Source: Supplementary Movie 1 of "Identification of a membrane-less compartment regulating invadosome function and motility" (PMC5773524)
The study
The authors study three scaffold proteins, liprin-α1, ERC1 and LL5, in cultured invasive cells. They ask what these proteins do in the breakdown of extracellular matrix and at invadosomes, the actin-rich membrane protrusions that such cells use to degrade matrix. Much of the work uses NIH-Src cells: mouse NIH-3T3 fibroblasts stably transformed with constitutively active Src (Y527F), which form large invadosomes, often grouped in rosettes.

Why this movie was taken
It follows two of the proteins together in living cells. NIH-Src cells were co-transfected with GFP-Liprin-α1 (green) and mCherry-ERC1 (red); overlap of the two looks yellow. No actin or adhesion marker is included, so invadosome cores are not labelled directly. Single merged view, laser scanning confocal microscope, 63x lens, one frame every 10 s for about 15 min. No clock or scale bar is visible in the frames supplied. No drug or silencing is stated for this movie.

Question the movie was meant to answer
Where in the cell are the two proteins found, how do their distributions compare, and what happens to them over time?

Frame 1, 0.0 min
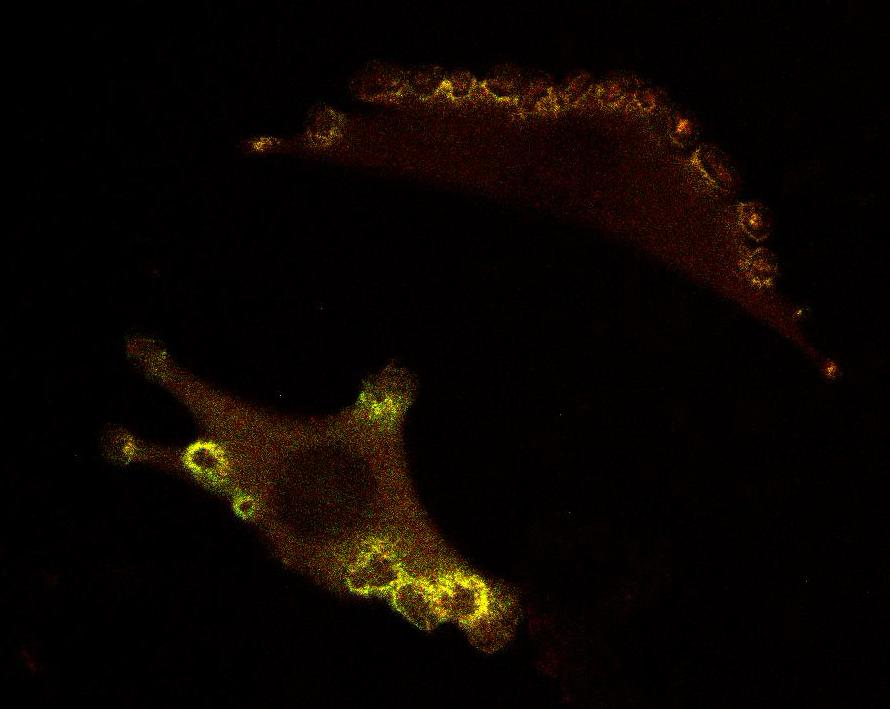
Two Src-transformed fibroblasts are holding liprin-α1 and ERC1 together in ring-shaped assemblies at their borders, probably around invadosomes. Constitutively active Src makes these cells replace much of their ordinary adhesion machinery with invadosomes, whose actin cores push on the matrix while proteases delivered there digest it. In Src-transformed NIH-3T3 cells a newly built rosette lasts hours (median about 200 min, PMC5765046), so a quarter of an hour should show reshaping more than whole life cycles. In other cells, liprin-α1, ERC1 and LL5 form scaffolds at the cortex near adhesions, where ERC1 and LL5 help link microtubule ends and vesicle delivery to the membrane (PMC4995097). The movie asks whether two of these partners share a place at invasive sites and move together as those sites remodel.

In the lower cell, both proteins concentrate in rims around weaker centres: two separate rings on one flank and a joined cluster at the opposite end. The upper cell, crescent-shaped, lines its convex edge with a row of smaller loops, some with a bright spot inside. Both proteins also accumulate at the tips of protrusions, while a diffuse cytoplasmic pool, mostly ERC1, surrounds a dim nucleus in the lower cell. The rims overlap strongly, but the liprin-α1-to-ERC1 balance differs between the cells, probably reflecting transfection levels. Without an actin marker, the hollow centres are only presumed rosettes, and one frame cannot show turnover.

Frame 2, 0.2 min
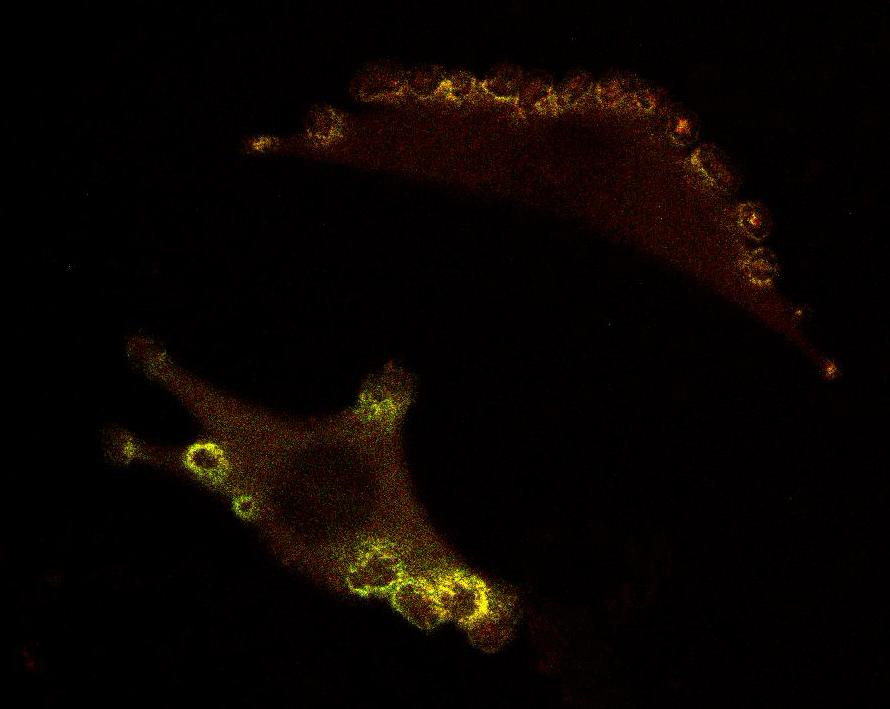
Over these ten seconds both cells hold their liprin-α1 and ERC1 assemblies in place: the two flank rings, the joined cluster and the row of loops along the crescent cell's convex edge keep their positions, sizes and overlap. The rims are therefore persistent assemblies on this timescale, not brief encounters of the two proteins at the membrane. A stable rim need not mean fixed molecules, because scaffold proteins could exchange with the cytoplasmic pool without the ring changing shape, and this movie cannot measure that. The lower cell's signal drops by nearly a fifth in cytoplasm, nucleus and flank rings together while the crescent cell's does not. Loss of protein or bleaching would not act on one whole cell in ten seconds, so a small focus change is the likely cause and this is not release of scaffold.

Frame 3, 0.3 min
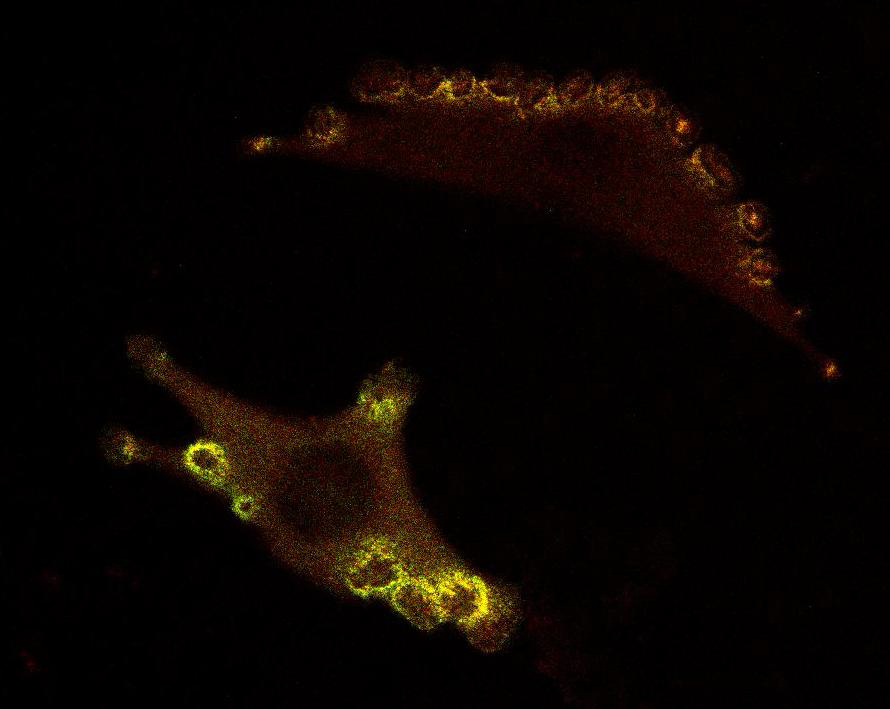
Neither cell visibly remodels its scaffold assemblies in these ten seconds. Liprin-α1 and ERC1 still share the two flank rings and the joined cluster of the lower cell, as well as the loops along the crescent cell's convex edge, with no ring opening, fusing or disappearing. Both proteins therefore keep the same layout over two successive intervals, consistent with any growth or dissolution of these presumed rosettes taking longer than tens of seconds.

The lower cell's cytoplasm, nucleus and rims all return to their starting brightness, which rules out bleaching as the cause of the earlier dip and fits a passing focus change. The patch at the base of its upper protrusion looks a little more compact, but this is within the grain of the signal, so it does not show that the proteins are gathering there.

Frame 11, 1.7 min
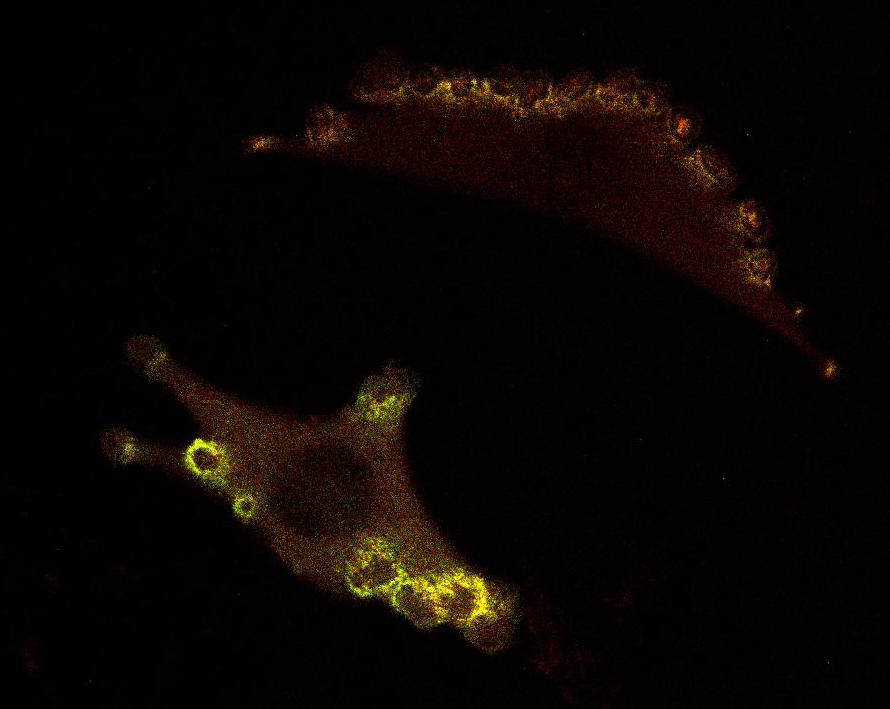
Both cells are now remodelling at particular sites. In the lower cell, liprin-α1 and ERC1 move outward around the larger flank ring, whose hollow widens by roughly a seventh while its rim stays bright, as expected if a presumed rosette's core expands inside it; scaffold rearrangement alone could look the same. The small ring and the joined cluster keep their form.

In the crescent cell, the lobe at the end of the main row farthest from the bend bulges outward without carrying the bright scaffold with it, since both proteins stay in the band at its base. Membrane can thus advance ahead of this scaffold. The outward side of several other loops loses a little definition, within what a focus change could produce. The oval loop on the shoulder changes gradually: its dark hollow begins to fill and it turns from a closed rim toward a grainy patch. Both proteins change together there, so they probably follow the same underlying structure, and a presumed rosette may be shifting or dissolving. Assemblies thus remodel within about a minute, but not in step.

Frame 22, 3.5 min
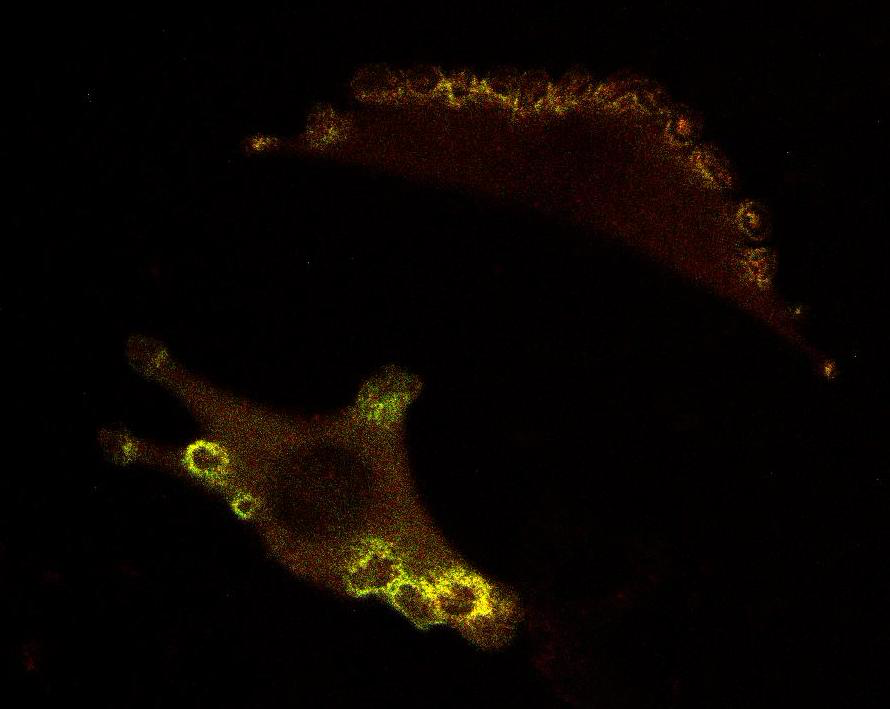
The lower cell is widening both flank assemblies. The small ring's hollow grows by more than half as liprin-α1 and ERC1 move into a slightly larger rim, and the larger ring opens a little further into a broader oval. Neighbouring assemblies therefore expand over the same two minutes. The two proteins stay together throughout, as expected if both border presumed rosettes whose cores are expanding and displacing them outward; rearrangement of the scaffold itself could look the same. The joined cluster shows cleaner boundaries between its hollows, with the last hollow's centre weaker and the middle hollow's edge-facing rim clearer.

In the crescent cell, the lobe that had bulged at the end of the main row draws back, so that membrane excursion was transient and the scaffold band at its base outlasted it. Thin outer arcs outline several loops while the brighter inward band persists. The shoulder loop remains a grainy patch. In the lower cell's upper protrusion, the liprin-α1-rich patch becomes less compact and somewhat weaker.

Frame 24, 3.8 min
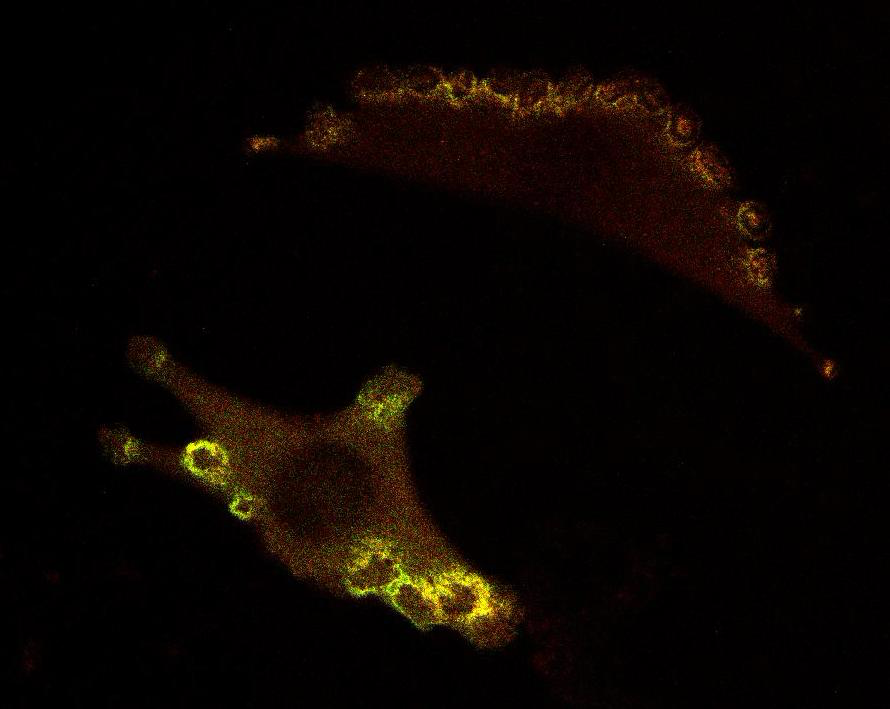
Both cells largely hold their scaffold assemblies over these twenty seconds. In the lower cell, liprin-α1 and ERC1 keep the larger flank ring open and the joined cluster divided into the same hollows; twenty seconds is too short to tell whether the wider ring is a lasting state. The small ring's rim looks a little more irregular and sits slightly nearer the cell edge, a shift too small to call movement.

In the crescent cell, two loops near the far end of the convex row hold a central spot separated from the rim by a weaker zone. Scaffold protein can therefore also lie inside a loop, with ERC1 prominent in one of these spots. If the loops are rosettes, the ring of actin cores may occupy that weaker zone, with scaffold on both sides. In this study's companion recording of ERC1 with an actin marker, in other NIH-Src cells, ERC1 avoids the actin cores, lies mainly on their cell-body side and is weaker within the rosette, which fits that guess; here the cores are unseen. The shoulder loop remains a grainy patch, with no sign of reforming.

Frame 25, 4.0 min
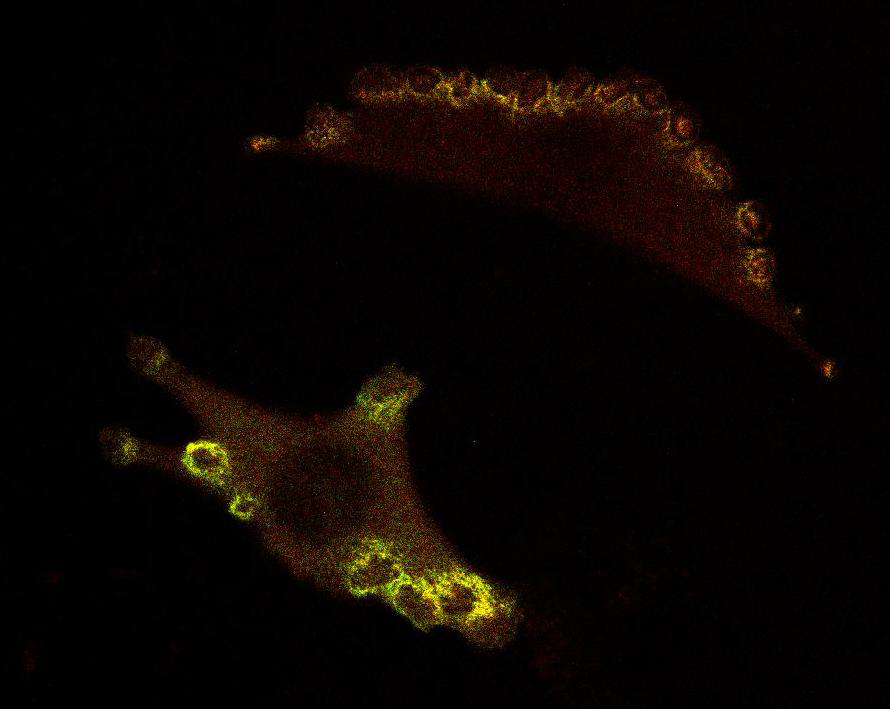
Both cells keep their scaffold layout over these ten seconds. In the lower cell, liprin-α1 and ERC1 still border the same open flank ring, small ring and divided cluster; slight fraying of the small ring's rim and of the walls between hollows is no larger than the scan grain. The wider flank ring therefore remains stable after its earlier expansion.

In the crescent cell, the outer arcs of the convex row are a little crisper, tracing rounded loops that rest on the brighter inward band. Several neighbouring loops sharpen together, so a small focus or membrane-height change explains this better than simultaneous recruitment. It also supports the idea that the outer rims were never fully dismantled when they faded earlier. The central spots persist in the far loops, one now drawn out as a short streak, so scaffold inside a presumed rosette is not just momentary noise. The shoulder loop is still a grainy patch.

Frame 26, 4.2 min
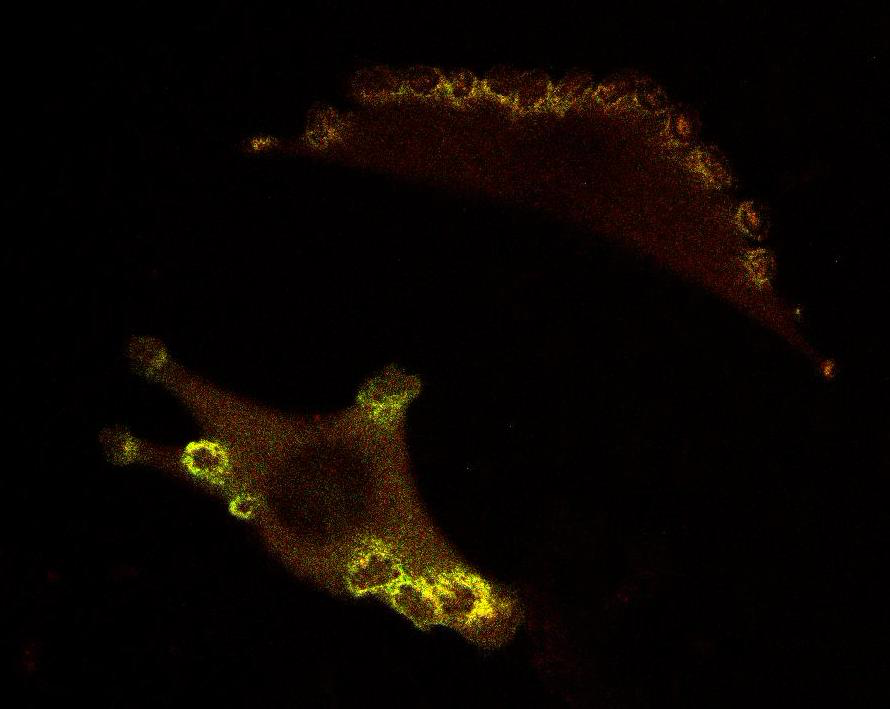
Both cells keep their scaffold assemblies in place over these ten seconds, with liprin-α1 and ERC1 still sharing the open flank ring, the small ring and the walls of the joined cluster. The small ring's rim looks smooth and more continuous again, so its earlier fraying was not the start of disassembly.

The lower cell's rims and cytoplasm brighten slightly together, while the crescent cell's outer arcs fade a little and its inward band persists. Such broad, opposite changes fit a slight focus or tilt shift better than recruitment or loss, and they strengthen the focus explanation for the arcs' earlier sharpening.

In the lower cell's upper protrusion, the liprin-α1-rich patch has a clearer border against a weaker tip. The two proteins may be organising around a new hollow there, but one frame cannot establish that.

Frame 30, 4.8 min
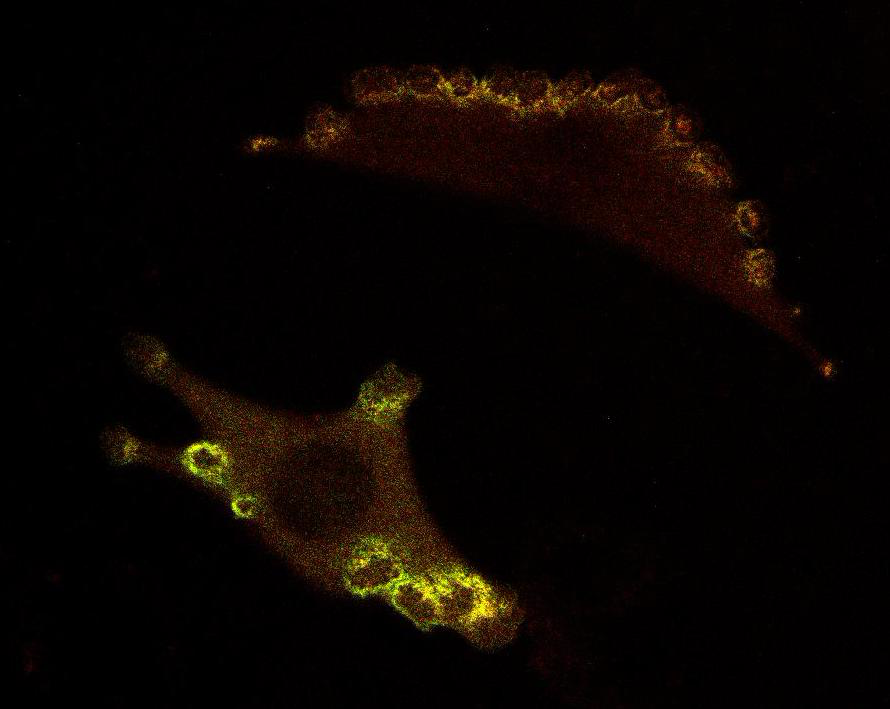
Over this half minute the lower cell lets its two flank hollows narrow while keeping every rim. Liprin-α1 and ERC1 still line the larger ring, but its hollow is now roughly a seventh smaller than at its widest, and the small ring's hollow has also shrunk a little. The earlier opening therefore looks like a transient expansion rather than a step to a new size. If the scaffold follows presumed rosette cores, these are contracting again, though inward movement of scaffold alone would look the same. The walls between the cluster's hollows remain, and no hollow closes or fuses.

In the lower cell's upper protrusion, the border of the liprin-α1-rich patch blurs, and the patch settles as a diffuse band behind a weaker tip. This weakens my suggestion of a new hollow there.

In the crescent cell, several loops along the convex row are again more completely outlined, while the inward band persists. The central spots inside the loop at the bend and the second-to-last far loop are clearly fainter than at the start, although the rims and the crescent cell's cytoplasm have hardly dimmed. Bleaching is therefore an unlikely cause, and scaffold may be leaving these interiors.

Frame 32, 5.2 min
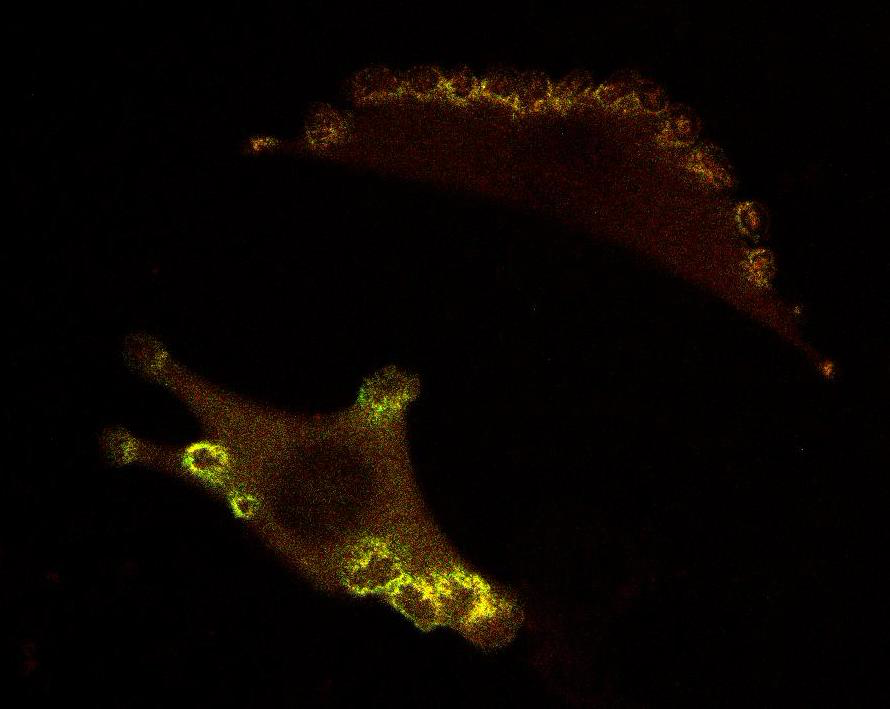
The lower cell narrows its larger flank hollow slightly further, while the rest of its scaffold holds. Liprin-α1 and ERC1 still share the rims of both flank rings and the walls between the cluster's hollows, and the small ring's hollow no longer shrinks. The larger ring is close to its starting size again, so its contraction has largely undone the earlier widening while the rim itself stayed intact. Small differences in rim sharpness elsewhere come and go without any hollow closing.

In the crescent cell, spots are still visible inside several of the loops, and one loop now shows a clearer rim around its spot, but the spots have not regained their earlier brightness. Their dimming therefore persists over this interval, which keeps open the idea that interior scaffold is less stable than the rim. The inward band persists along the main row while the outer arcs soften slightly, within what a focus change could produce.

In the lower cell's upper protrusion, liprin-α1 signal is relatively stronger along one side of the base. The two proteins' proportions may vary locally there, but this appears only at the end of the interval and needs to persist before it suggests separate recruitment.

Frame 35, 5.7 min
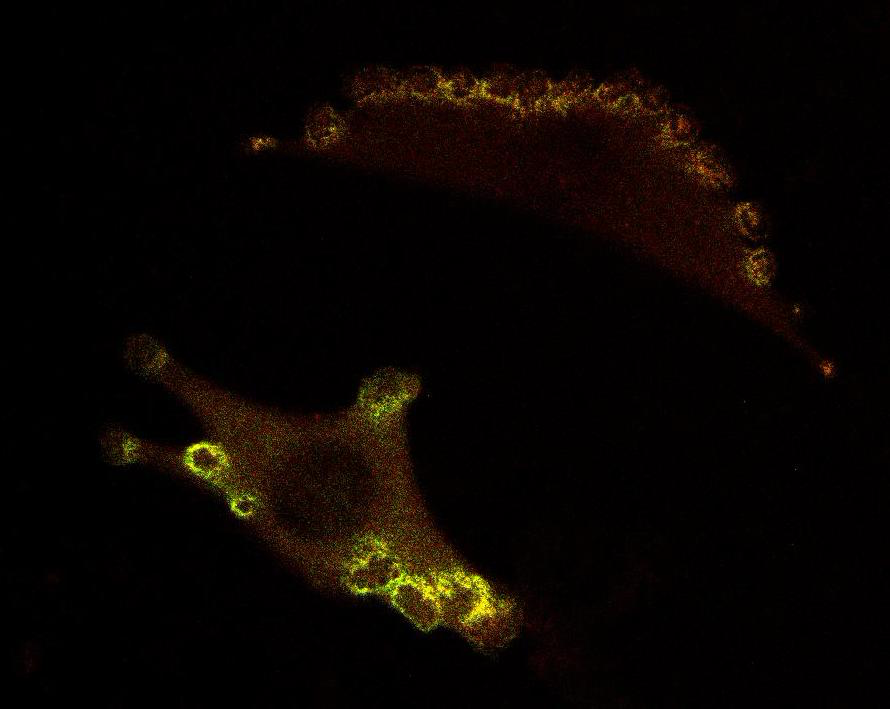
The lower cell maintains its presumed rosettes while liprin-α1 and ERC1 settle into slightly tidier rims. Both flank rings look more sharply bordered by the end, with less diffuse signal around them, but their weak centres do not clearly widen and every hollow of the joined cluster persists. The cytoplasm dims a little as the rims sharpen, so a small focus change explains this at least as well as recruitment from the cytoplasmic pool.

In the upper protrusion, the liprin-α1-rich side of the base fades into a mixed band, so it did not persist and no longer supports separate recruitment. That band borders a weaker tip with a faint outer edge, which keeps a hollow there possible but unproven.

In the crescent cell, the shoulder loop now shows a partial rim around a weaker interior. The scaffold may be reassembling there, which would make its earlier loss of definition partly reversible, but the outline is faint and must last before it counts as reformation.

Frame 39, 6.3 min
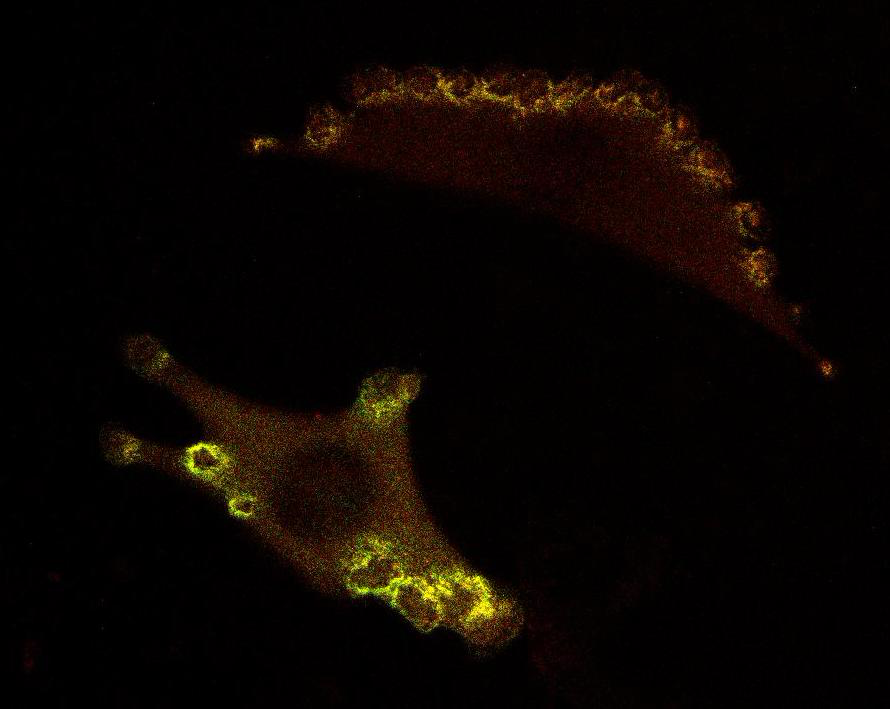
The lower cell begins to spread scaffold from its small flank ring toward the cell edge. Over about forty seconds liprin-α1 and ERC1 thicken the ring's edge-facing side while the hollow keeps its size, so the scaffold may be extending along the membrane around an unchanged presumed core. The larger ring has a slightly more diffuse inward side and no wider centre, so its expansion has not resumed. The divided cluster persists.

The crescent cell keeps its inner scaffold border along the convex row. Liprin-α1 and ERC1 still form a scalloped band that cups the bases of neighbouring loops, brighter at the end of the interval but no thinner, so there is no clear sign that they are being confined to the margins between presumed rosettes. A focus change could account for the brightening. The spot near the row's end persists. The shoulder loop is mostly a grainy patch, with at most a small weaker notch at one end.

